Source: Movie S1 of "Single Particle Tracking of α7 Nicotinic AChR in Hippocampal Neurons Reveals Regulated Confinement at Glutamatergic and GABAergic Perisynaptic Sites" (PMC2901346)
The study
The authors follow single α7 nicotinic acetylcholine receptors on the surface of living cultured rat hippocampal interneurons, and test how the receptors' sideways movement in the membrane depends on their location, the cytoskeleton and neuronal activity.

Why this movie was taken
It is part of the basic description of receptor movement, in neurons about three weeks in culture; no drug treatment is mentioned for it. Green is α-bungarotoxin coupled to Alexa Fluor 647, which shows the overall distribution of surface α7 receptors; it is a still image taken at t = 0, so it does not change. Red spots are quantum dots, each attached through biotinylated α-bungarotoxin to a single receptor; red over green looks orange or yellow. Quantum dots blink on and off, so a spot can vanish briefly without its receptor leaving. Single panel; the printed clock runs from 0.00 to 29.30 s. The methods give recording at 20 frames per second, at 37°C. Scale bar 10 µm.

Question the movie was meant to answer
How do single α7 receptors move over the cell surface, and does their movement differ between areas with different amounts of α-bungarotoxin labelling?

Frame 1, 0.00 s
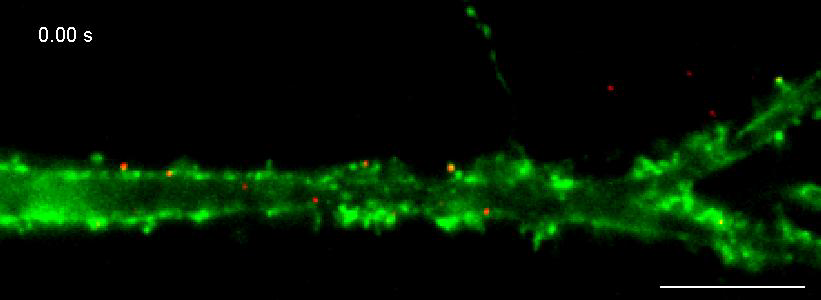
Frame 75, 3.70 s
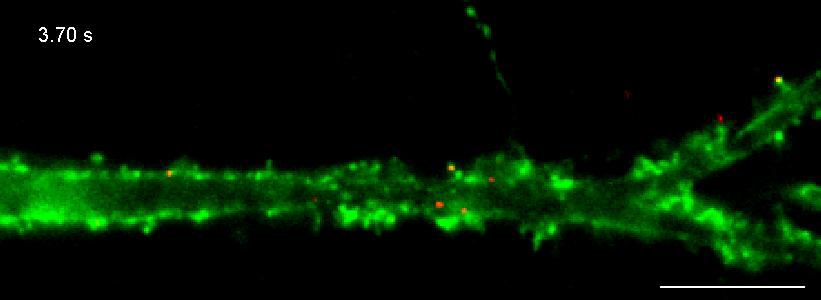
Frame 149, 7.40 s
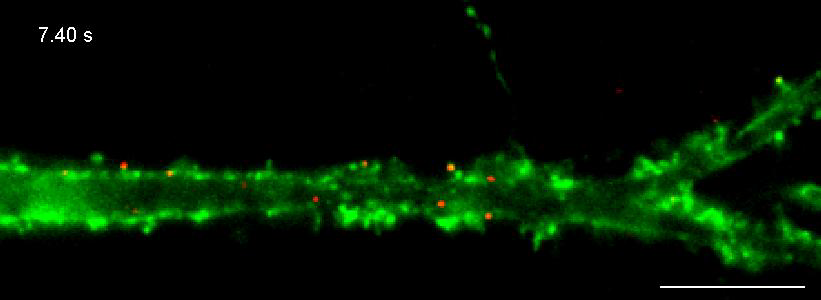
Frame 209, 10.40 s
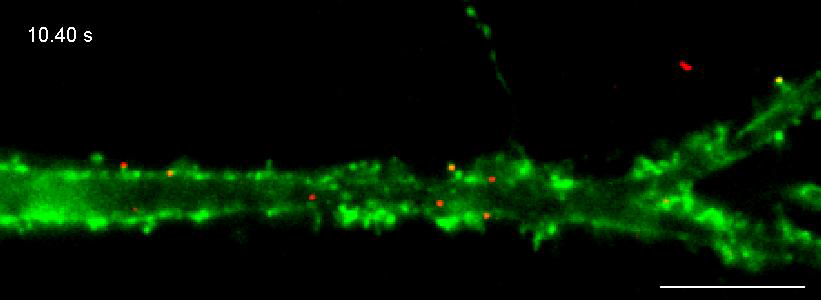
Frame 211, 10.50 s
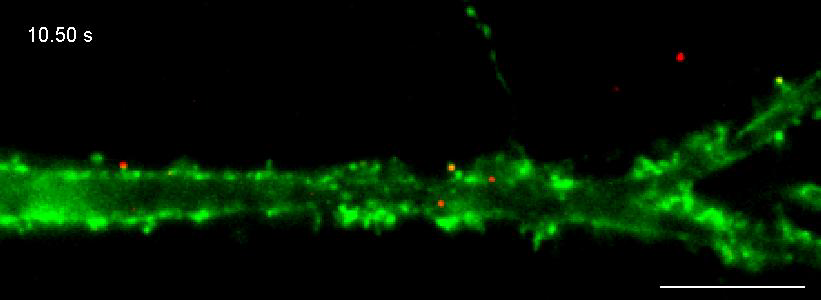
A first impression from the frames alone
Wandering receptors on the dendrite move mainly along its long axis. Seen in the sampled frames: the patch wanderer covers about 3 µm along the shaft but only about 0.6 µm across it. The sparse-shaft wanderer covers about 2 µm along and under 1 µm across. The receptor near the lower edge before the fork also shifts lengthwise late in the movie. Foreshortening on a curved surface reduces apparent sideways movement near the edges, but should matter less for receptors well inside the outline. Inference: lengthwise corridors, longitudinal cytoskeletal barriers or membrane ridges may guide the receptors. From other work, spectrin-actin rings run around neurites, so ring-shaped fences alone would be expected to hinder lengthwise movement, which is the opposite bias.

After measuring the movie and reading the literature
One receptor rides a narrow forked track
One of the two wandering receptors runs back and forth along a thin forked path that roughly follows the dendrite, but the other wanders in almost every direction, so the two movies show no general rule that receptors move lengthwise.

The first reader said that two wandering receptors move mainly along the dendrite. I tracked the dots in both movies. One of those two does. Across nine mobile dots I could classify, five are lengthwise, all toward an edge; of three well inside the outline, none is. No physical cause could be tested: there is no membrane or 3D image of these paths.

The receptor by the rich lower patch spans 3.6 µm along and 0.8 µm across. It diffuses at 0.134 µm²/s lengthwise and 0.017 crosswise, a ratio of 0.13 (0.08-0.20), visible between successive frames. Its path is a fork: two lines 0.35 µm apart, each about 0.03 µm in spread. Both arms were re-entered, and every switch passed through the junction. None of 312 simulated walks on cylinders or broad bands produced such a fork. However, the left end of the path is broad, close to isotropic, so this is not one lane of constant width.

The sparse-shaft receptor, at the middle of the outline, is nearly still for nine or ten seconds, then spreads 2.6 by 1.5 µm. Its along/across ratio is only 1.3-1.65, with one-second movements in many directions. The late lower-edge receptor is lengthwise, but brief.

Movie S2 agrees in part: two edge dots are lengthwise and two inside are not, one of them travelling across the shaft at a branch point.

What is the fork? The likeliest answer is a thin branched process, filopodium or axon, lying along the dendrite. Background neurites measured in the same way are strongly one-dimensional in five of seven fragments, but two are not, and the linear ones are wider and mostly faster than the patch arms. That comparison therefore supports the idea only loosely. A faint labelled streak near the right end helps. Foreshortening, described by Renner and colleagues, probably explains the other edge tracks, and is a poor but not excluded fit for the fork. My earlier argument that a constant spot width rules out depth movement failed its control and is withdrawn. A lane or ridge on the dendrite itself stays possible, about one in five.

The source paper plots both tracks in Figure 2D and says that diffusion on axons and filopodia is practically one-dimensional. Figures 3 to 6, S1 and S2 show no directional split.

So the finding is mostly ordinary: a linear path of a known kind, generalised to a second receptor that does not share it. What remains is one forked, reused path, seen in a single receptor.

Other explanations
1) Foreshortening on a round dendrite. For: all 5 lengthwise tracks lie toward an edge (patch u 0.45-0.74). For the patch dot, a cylinder (radius 1.5-2.5 µm) gives the observed ratio and width together in 0-3.7% of 300 runs per setting when started up to 75% toward the edge, and 2-9% at 95%; it gives the fork in 0 of 158. Real dendrites are not smooth cylinders, so not excluded: about 10% for the patch dot, the likeliest cause for the other edge tracks. My earlier depth argument from constant spot width is withdrawn: the same fit did not read the hazy dots as wider, so it has no positive control.
2) Lengthwise lanes or ridges on the dendrite itself (the first reader). For: narrow reused lane over the shaft. Against: 0 of 3 interior dots lengthwise; broad left part. The paper finds nocodazole and latrunculin change D but reports no direction. About 20%.
3) Drift, codec, linking or identity swap: drift is slow and small, immobile dots are not comparably elongated, one dominant dot, no hops. Under 5%. Blinking on/off of one dot was not tested as proof of a single receptor.
4) Chance elongation of an isotropic walk: excluded for the patch dot by short-lag anisotropy; sufficient for the sparse dot's late arms.

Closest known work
Nearest opened: PMC3183067 (Renner 2011), splits QD displacements on tubular membranes and neurites into longitudinal and transverse parts and shows projection shrinks the transverse part. Same measurement and geometry issue; it uses GFP-GPI on axon-like neurites and, in the passages read, has no forked reused path over a dendrite. Left as new: only that one forked path (1 receptor).
PMC2901346 (source): plots the tracks, states one-dimensional diffusion on axons/filopodia; no axis split, no fork.
PMC2810327 (opened by keyword): Eag1 QDs on thin distal neurites; no axis analysis in passages returned.
PMC10278981 (opened by keyword): commentary on SK channels and actin; no axial result in passages returned.
PMC6497228 (not opened, abstract start): model, actin rings limit lengthwise diffusion in axons.
PMC7371643 (not opened, abstract start): longitudinal actin fibres in neurons.

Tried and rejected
General axial bias: 5 of 9 dots overall, 0 of 3 interior. Foreshortening as full cause of the fork: 0 of 158 cylinder walks. Strip width: the window ratio fits 0.1-0.2 µm, but the D ratio fits 0.2-0.3 µm (0.037 and 0.163 against 0.13); tilt and fork probably explain the difference, so no single lane width is claimed. Spot width as a depth gauge: failed its positive control, withdrawn. First fixed-box tracks mixing two dots replaced by linked tracks. Axis-rotation near the fork dot not done.

